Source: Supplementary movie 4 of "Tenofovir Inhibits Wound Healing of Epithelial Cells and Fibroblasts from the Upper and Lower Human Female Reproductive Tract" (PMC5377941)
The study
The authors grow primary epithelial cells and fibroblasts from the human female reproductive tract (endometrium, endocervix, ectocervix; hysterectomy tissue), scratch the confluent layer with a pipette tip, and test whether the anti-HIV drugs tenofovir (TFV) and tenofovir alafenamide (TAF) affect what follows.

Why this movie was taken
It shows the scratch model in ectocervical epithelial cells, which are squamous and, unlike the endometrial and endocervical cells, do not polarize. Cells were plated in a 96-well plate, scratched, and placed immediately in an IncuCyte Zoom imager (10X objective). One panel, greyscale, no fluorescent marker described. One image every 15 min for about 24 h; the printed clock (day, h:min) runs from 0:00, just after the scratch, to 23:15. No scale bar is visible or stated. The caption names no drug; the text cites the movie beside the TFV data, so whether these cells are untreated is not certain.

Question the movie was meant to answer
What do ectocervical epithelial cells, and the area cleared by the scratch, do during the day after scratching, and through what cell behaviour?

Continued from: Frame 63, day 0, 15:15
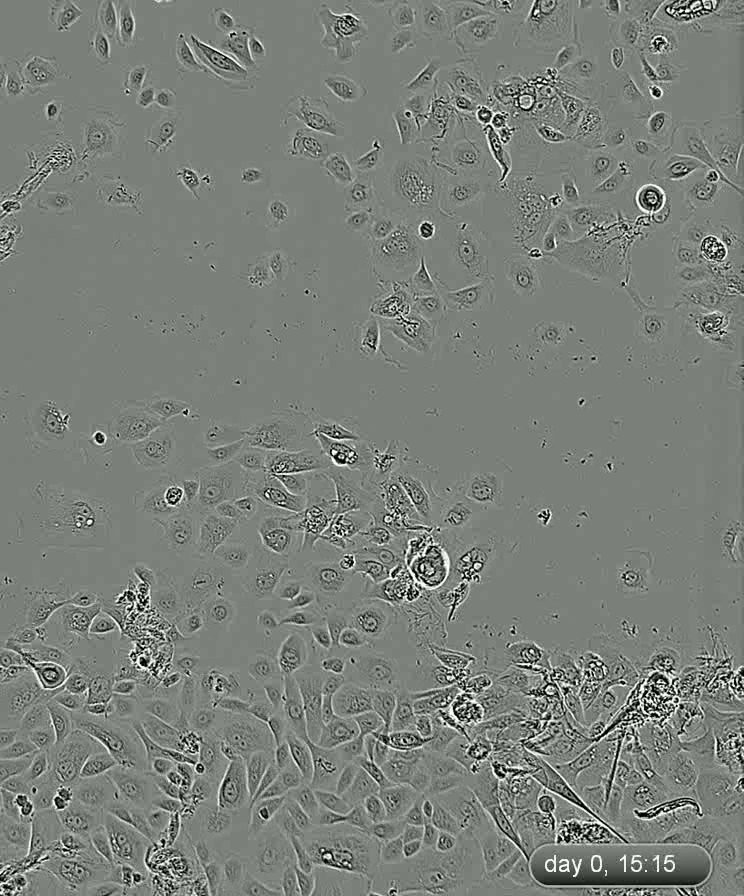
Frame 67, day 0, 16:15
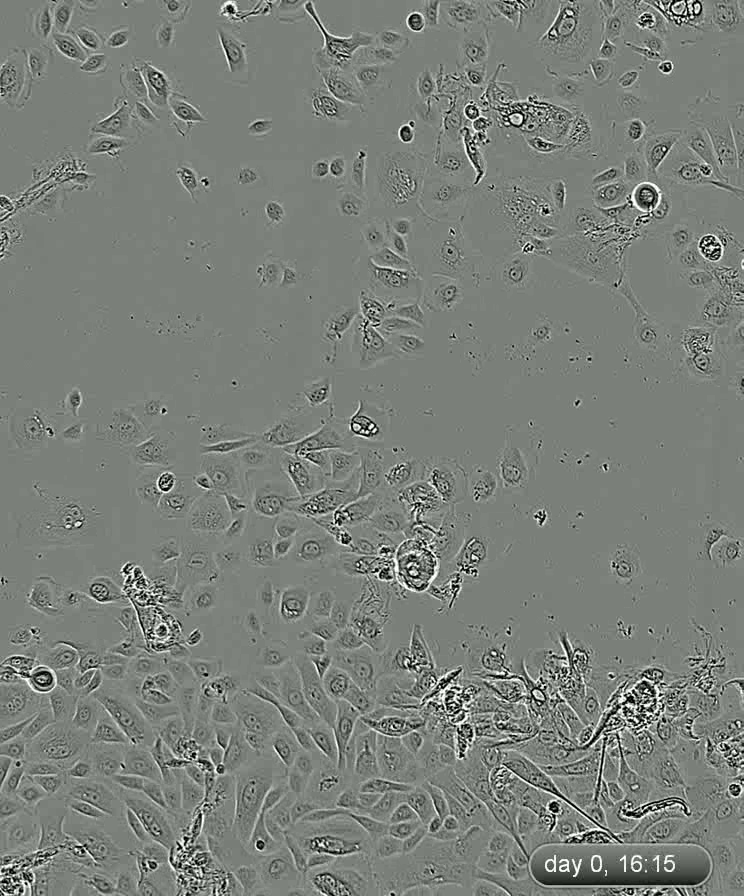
The finger is now pushed by advance at both its tip and base. One foremost cell crawled about a cell length off the attached row into the remaining gap, and the vacuolated cell followed closely, so its vacuoles have not stopped it moving. A large cell at the finger's base travelled about a length gapward, again favouring active followers. Two flank cells crept obliquely out with lamellae, widening the finger, while the swollen body shifted along the wound without gaining ground.

The opposite island contributed less: its projecting cells drifted gapward by about a quarter of a cell length while edge cells rearranged and one drew back. The narrowest gap is now about one cell length, closed mainly from below, still without contact.

A scattered opposite cell rounded by 15:30, was a pair by 16:00 and then began spreading, fitting mitosis; an island cell became a pair by 15:30. The outrider's round body respread and crawled away from a small flat cell beside it, so both products of that division are alive and motile.

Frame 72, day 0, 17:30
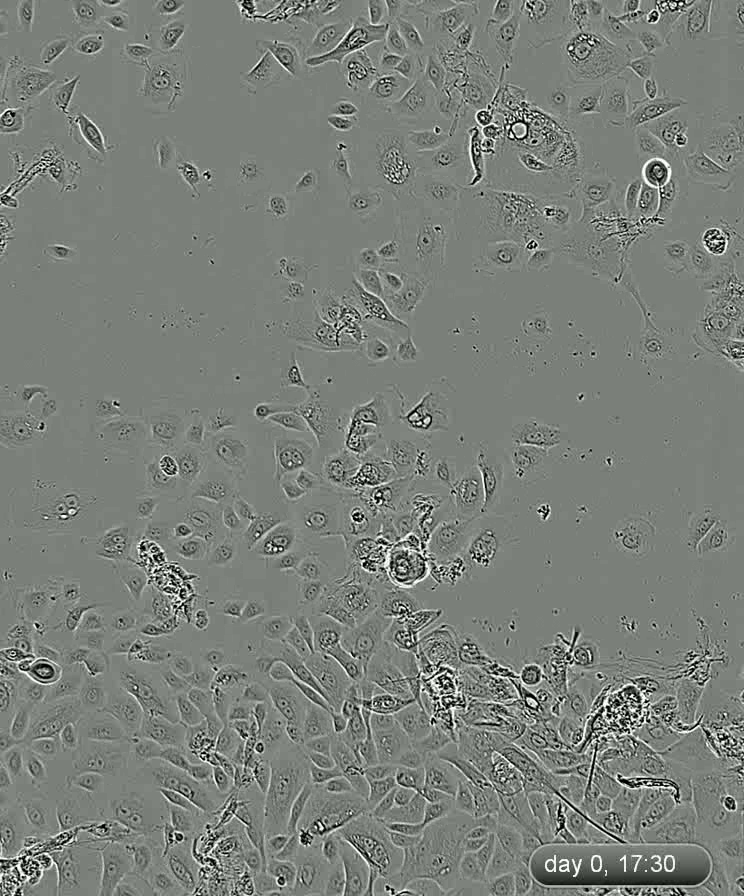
The two sides of the wound are now almost within reach, through movement on both sides. The finger's foremost cell stretched across the gap, carrying a long process at 17:00, then contracted by 17:15 and put out a shorter one. The island's projecting cells crept about half a cell length gapward, shifted along their margin and spread a broad, smooth-edged lamella beside that process. Less than a cell length separates them. Contact cannot be confirmed, so the retraction may be ordinary protrusion cycling rather than a response to touch.

Behind it, the finger is widening. The vacuolated cell crawled about a length along the wound, and two flank cells advanced obliquely as others took their places. A long spindle cell in the front row shortened and moved up. Compact cells from the strand-covered margin climbed toward the swollen body, which gained nothing, filling the cleft and probably rejoining finger and margin into one front.

A round cell appeared among the strands by 17:30, and an opposite scattered cell probably divided. Crawling still dominates.

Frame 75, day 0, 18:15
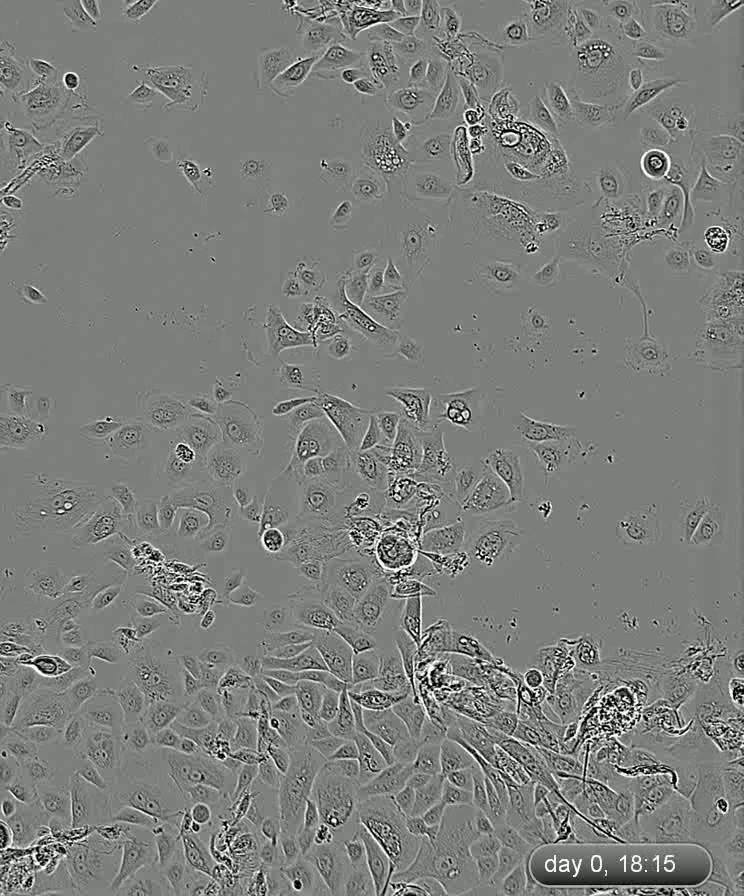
The two fronts are now sliding past each other as much as they are closing. The half of the finger beside the swollen body moves along the wound at more than half a cell length per hour and gains little ground, while the island's projecting cells slide the opposite way. The foremost cell elongated by 18:00 and shortened again almost in place, and the island's edge cell spread a large, smooth lamella beside it. The two nearly touch, but contact is still not resolvable.

On the finger's side away from the swollen body, cells do creep gapward, by up to about half a cell length, behind broad lamellae. The vacuolated front cell again moved along the wound, so being at the front does not fix its direction.

In the cleft behind the swollen body, a compact cell stretched into a taut spindle toward the strand-covered margin, which supports their rejoining. Nearby spindle cells swung toward the wound's axis, probably as contractile tension was redistributed.

A vesicle-filled cell within the finger rounded by 17:45 and has not divided: mitosis or stress. A scattered opposite cell rounded by 18:00 and one deep in the sheet by 18:15; neither has divided. The round cell among the strands remains single.

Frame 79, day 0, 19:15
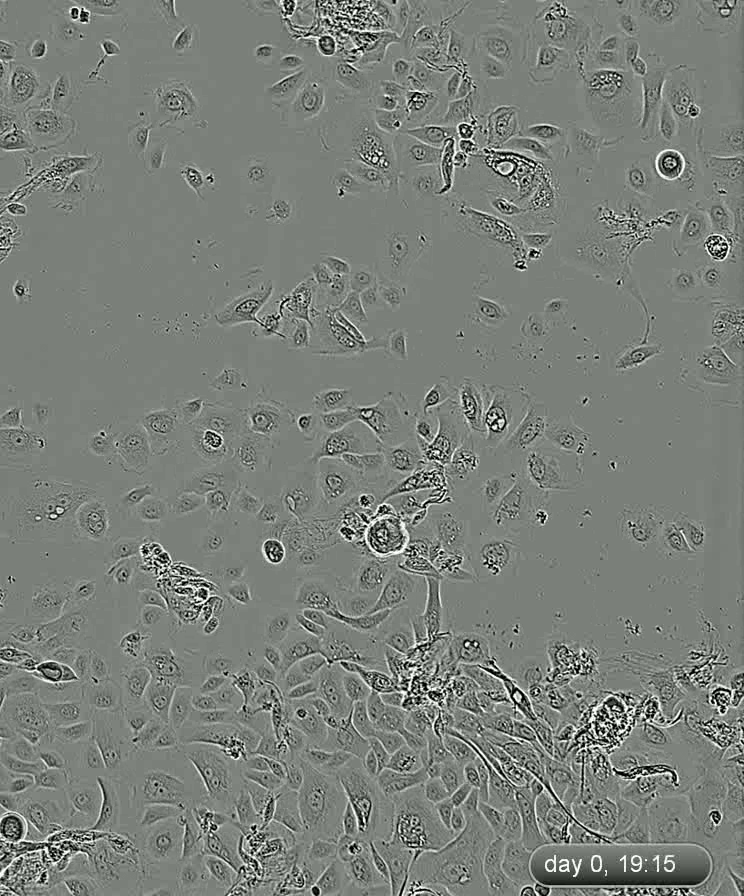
The margin is contracting around its strands while the finger shifts forward and sideways, and the two sides of the wound have not joined. The folded strand material curled at its edge by 18:30, then compacted into a dense clump. Neighbouring cells stretched into taut spindles pointing at it, probably because actomyosin pulling through their adhesions gathered the material. The spindle cell linking it to the swollen body persisted and thickened as that body moved gapward by about half a cell length, so the link is still bearing strain or lengthening actively.

At the narrowest gap, the finger's outermost small cell moved back toward its own row, and the island's broad-lamella cell crawled along the wound. About a cell length now separates the sides, so the earlier near-touch did not become a lasting junction. The vacuolated cell and its neighbours crept mostly along the wound.

The scattered opposite cell that had rounded became a pair by 18:30, fitting mitosis. The round cell among the strands flattened by 18:45 without visible daughters.

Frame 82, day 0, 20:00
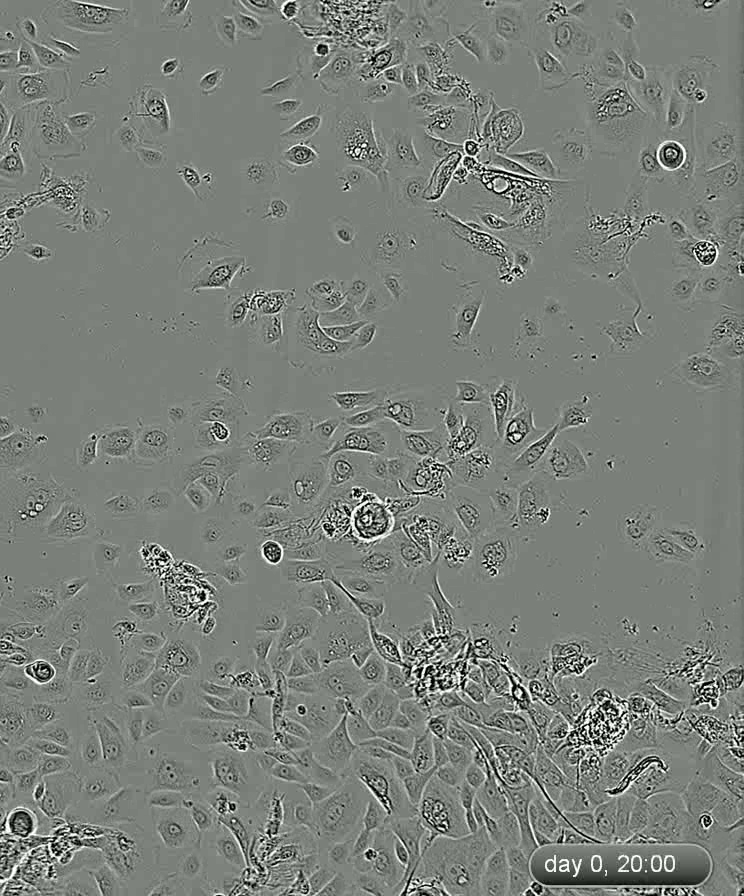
The finger is spreading sideways instead of closing the gap, and tension around the clumped strands is being relayed through chains of cells. On its wound-facing row, a large cell crept about a length along the wound and a smaller one stretched in the same direction. Flank cells edged outward, one becoming a spindle angled toward free substrate. The narrowest gap is still up to a cell length wide, without contact.

In the cleft, a spindle cell that lay along the wound swung round by 20:00 to meet another end to end, pointing at the clump, probably under actomyosin tension. The older linking cell thinned at its far end as its body stayed near the clump while the swollen body moved away; that attachment may be weakening.

Opposite, one edge cell backed away from the gap, and a long-tethered cell recoiled about a length toward its island, shortening its tether as it respread. One island cell did spread a fan-shaped lamella toward the finger. The projecting cells as a group gain little ground and slide along the wound against the finger's direction, so this side moves with some coordination, but not toward closure.

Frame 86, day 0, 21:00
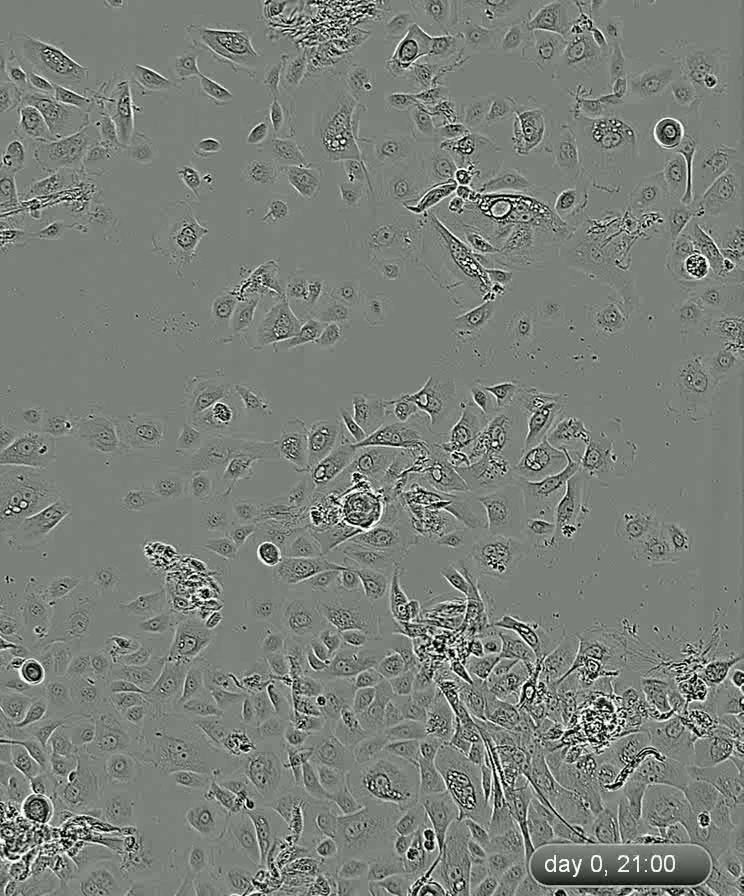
The bridge across the cleft has broken, so the strained attachment suspected earlier did give way. By 20:15 the two spindle cells joined end to end had parted: the upper one shortened against the finger's base, while the one beside the clumped strands raised a tapered process of its own toward the finger. The contact probably failed under actomyosin pull. A small rounded cell then emerged from the clump by 20:30 and crept up beside the other upright spindle cell. The clump edged gapward, so cells still pull on it.

The finger again spread mainly along the wound: flank cells moved outward by half to about one cell length, the foremost with a broad lamella. Its wound-facing row gained little. The opposite island shifted sideways and withdrew its fan-shaped lamella, leaving the narrowest gap about one cell length or slightly more, without contact.

Deep in the sheet, a cell rounded at 20:30 was a pair by 20:45, fitting mitosis.

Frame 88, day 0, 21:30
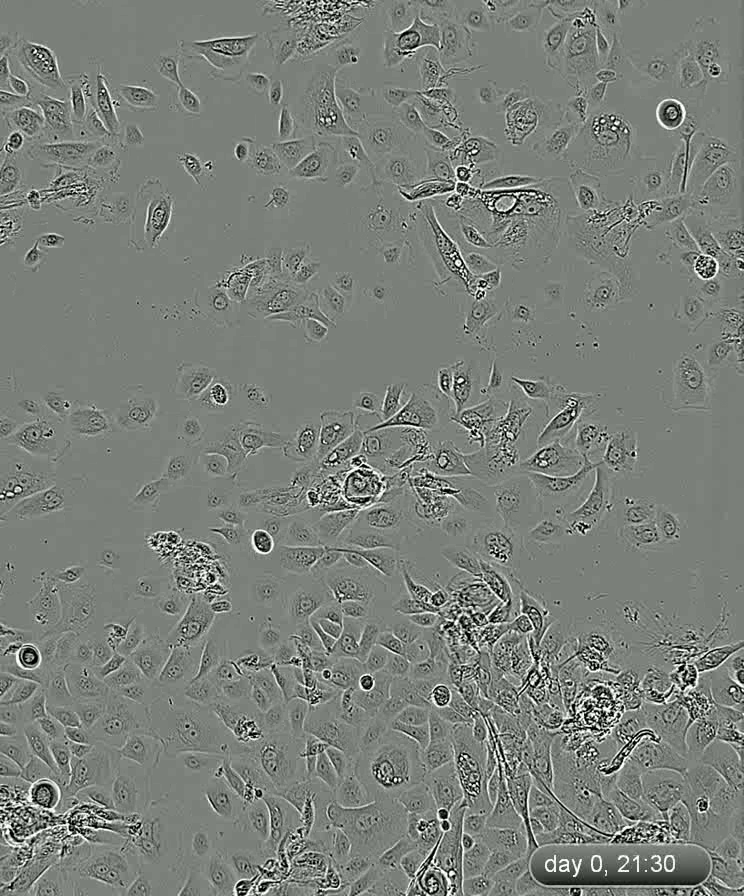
The cells around the clumped strands are repolarizing toward the gap after their bridge broke, while the finger no longer gains ground and only slides along the wound. One cell that lay obliquely beside the clump swung almost upright by 21:30. The small cell that emerged earlier lengthened along its neighbour, and the two now arch over the clump's free side. The clump slid mostly along the wound toward them, probably dragged by their traction. The opposite upright cell shortened its tapered process without a clear new link to the finger's base.

Much of the apparent gapward movement is a shift of the whole field; corrected for it, the finger's front gained nothing measurable toward the gap, although its cells kept moving sideways at about half a cell length per hour. An opposite edge cell did crawl toward it, narrowing the gap to under a cell length, still without contact. A scattered opposite cell flattened and crept along the wound.

Deep in the sheet, one cell rounded by 21:15 and another by 21:30, possibly entering mitosis; neither has divided.

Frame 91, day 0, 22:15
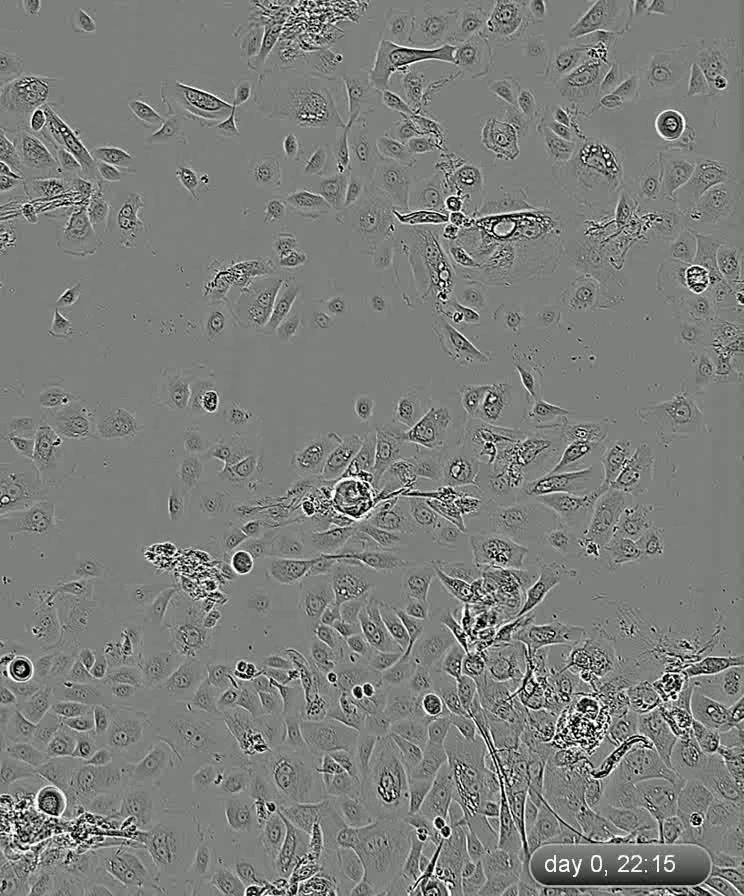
The two sides of the wound are converging mainly because an opposite edge cell is now crawling, not because the finger is pushing forward. That cell stretched into a spindle and moved about half a cell length gapward after allowing for field shift. A small finger cell slid along the front and now points a tapered end across the gap. Their tips lie less than a cell length apart, without visible contact.

Around the clumped strands, the arch of cells has opened. One cell crawled up by 22:00 and stretched obliquely toward open substrate, while a neighbour flattened below it. The clump itself condensed without following them, so it is not simply towed by their traction. A vesicle-filled cell at the finger's base spread angular edges nearly to these cells, perhaps beginning a new link. Refractile material beside the swollen body was drawn into a taut strand, probably by diverging cell traction.

Of the two rounded cells deep in the sheet, one became a pair by 22:15, fitting mitosis; the other remains single.

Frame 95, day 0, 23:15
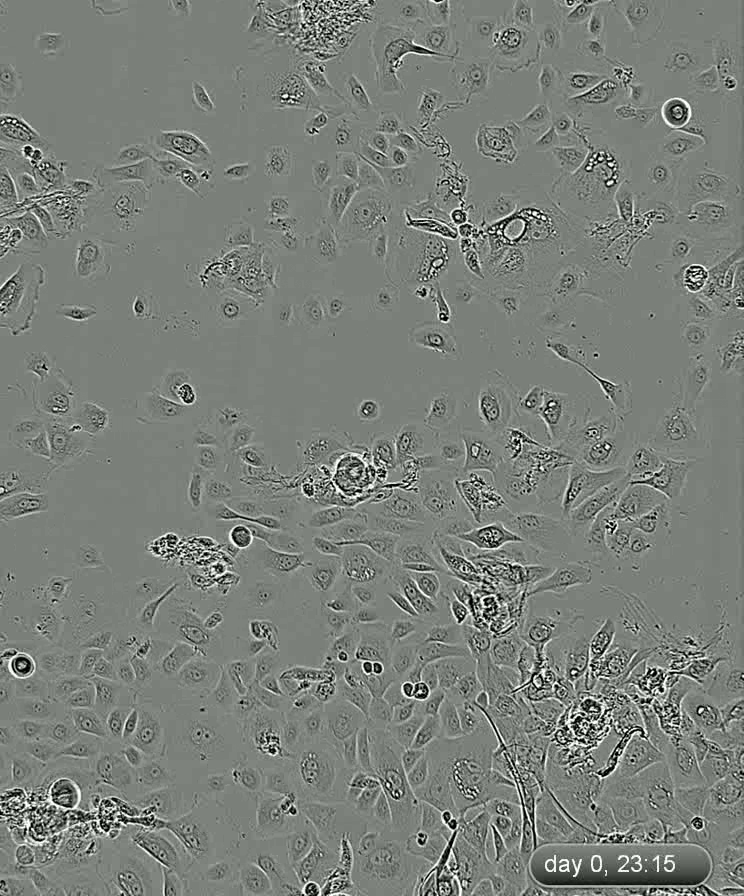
By the end of the day the sheet has refilled roughly half of the clearing but has not closed it. Along the finger, motion still runs mostly sideways: one front-row cell crawled about a cell length along the wound, then stood upright behind a thin lamella. The small tapered cell crept outward while its neighbour stayed back, drawing out a thin process between them, probably an adhesion that has not yet let go. It now lies less than a cell length from the opposite island, whose spindle cell shortened and spread sideways. No contact is visible.

The taut strand beside the swollen body lengthened, then snapped by 22:45. Its end recoiled and the attached cell compacted, supporting diverging traction. The vesicle-filled cell drew in its edges and stretched along the wound without clearly linking to the clump's cells.

The remaining rounded cell deep in the sheet divided, visibly a pair by 23:00. Over the day, loosely collective crawling covered most of the regained ground, about two thirds of it from the lower sheet and the rest from the opposite side. Division was steady but probably contributed less; its share cannot be read from these frames.

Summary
Ectocervical keratinocytes refill cleared substrate mainly by crawling. Flat lamellae extend from free edges, probably driven by actin and integrins, while cell contacts loosely couple neighbours and followers also move actively. At 0:00 the strip was nearly bare. By 3:00 the lower sheet had begun to advance, its rear rows already streaming gapward, and from about 5:00 part of it formed a finger. From 9:15 the finger broadened as cells exchanged leading positions and followers crowded in. Neither a detached former tip cell nor a retracting front cell stopped it. The opposite side at first only loosened and shed single cells; from about 11:30 its central island cells drifted gapward together. By 15:15 the narrowest gap was one to two cell lengths. The finger's flank had begun to slide along the wound by then, and after about 17:30 sideways motion dominated the front there, while the island's projecting cells slid the opposite way. Around clumped strands, cells stretched taut, and a cellular bridge parted by 20:15, probably under contractile tension. Rounded cells became pairs from 0:30 onward, fitting mitosis, though one detached cell respread with two nuclei. Cover reached about half of the clearing by 19:15 and rose little afterwards; at 23:15 no contact was visible across the narrowest gap.

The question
The cells refilled roughly half of the clearing within a day, mainly by loosely collective crawling, about two thirds of it from one margin, helped by individually migrating cells and by division. The movie answers this clearly for this field. Comparing 0:00 with 10:30 and 15:15 shows the advancing finger; 19:15 and 23:15 show its broadening and the incomplete closure. The mechanism is answered only partly: protrusion and follower movement are visible, but forces, junctions and the share due to division are not. Without a scale bar, only relative rates are available. With uncertain treatment and no comparison, the movie says nothing about a TFV effect.

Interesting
First, the two margins behaved differently: the lower sheet was streaming gapward by 3:00, while the opposite island loosened and joined in only from about 11:30. Cell density, differentiation or scratch damage could explain this. I am confident of the difference, not its cause. Involucrin and keratin-14 staining after imaging, with plating density varied across replicate scratches, would test it.

Second, the two fronts turned sideways, in opposite directions, before any contact was visible. Cells may lose directional bias as free space narrows, sense a diffusible signal, or touch through processes too thin to resolve. I am confident of the turn and unsure of its cause. Membrane-labelled, higher-magnification imaging and medium flow across the gap could separate these.

Third, the swollen body travelled about six cell lengths with the sheet, and strand material condensed where cells stretched. The sheet may mechanically gather injury remnants. Carriage is likely, contractile gathering a guess. A viability dye would establish what the body is; traction-force imaging with and without blebbistatin would test the pulling.

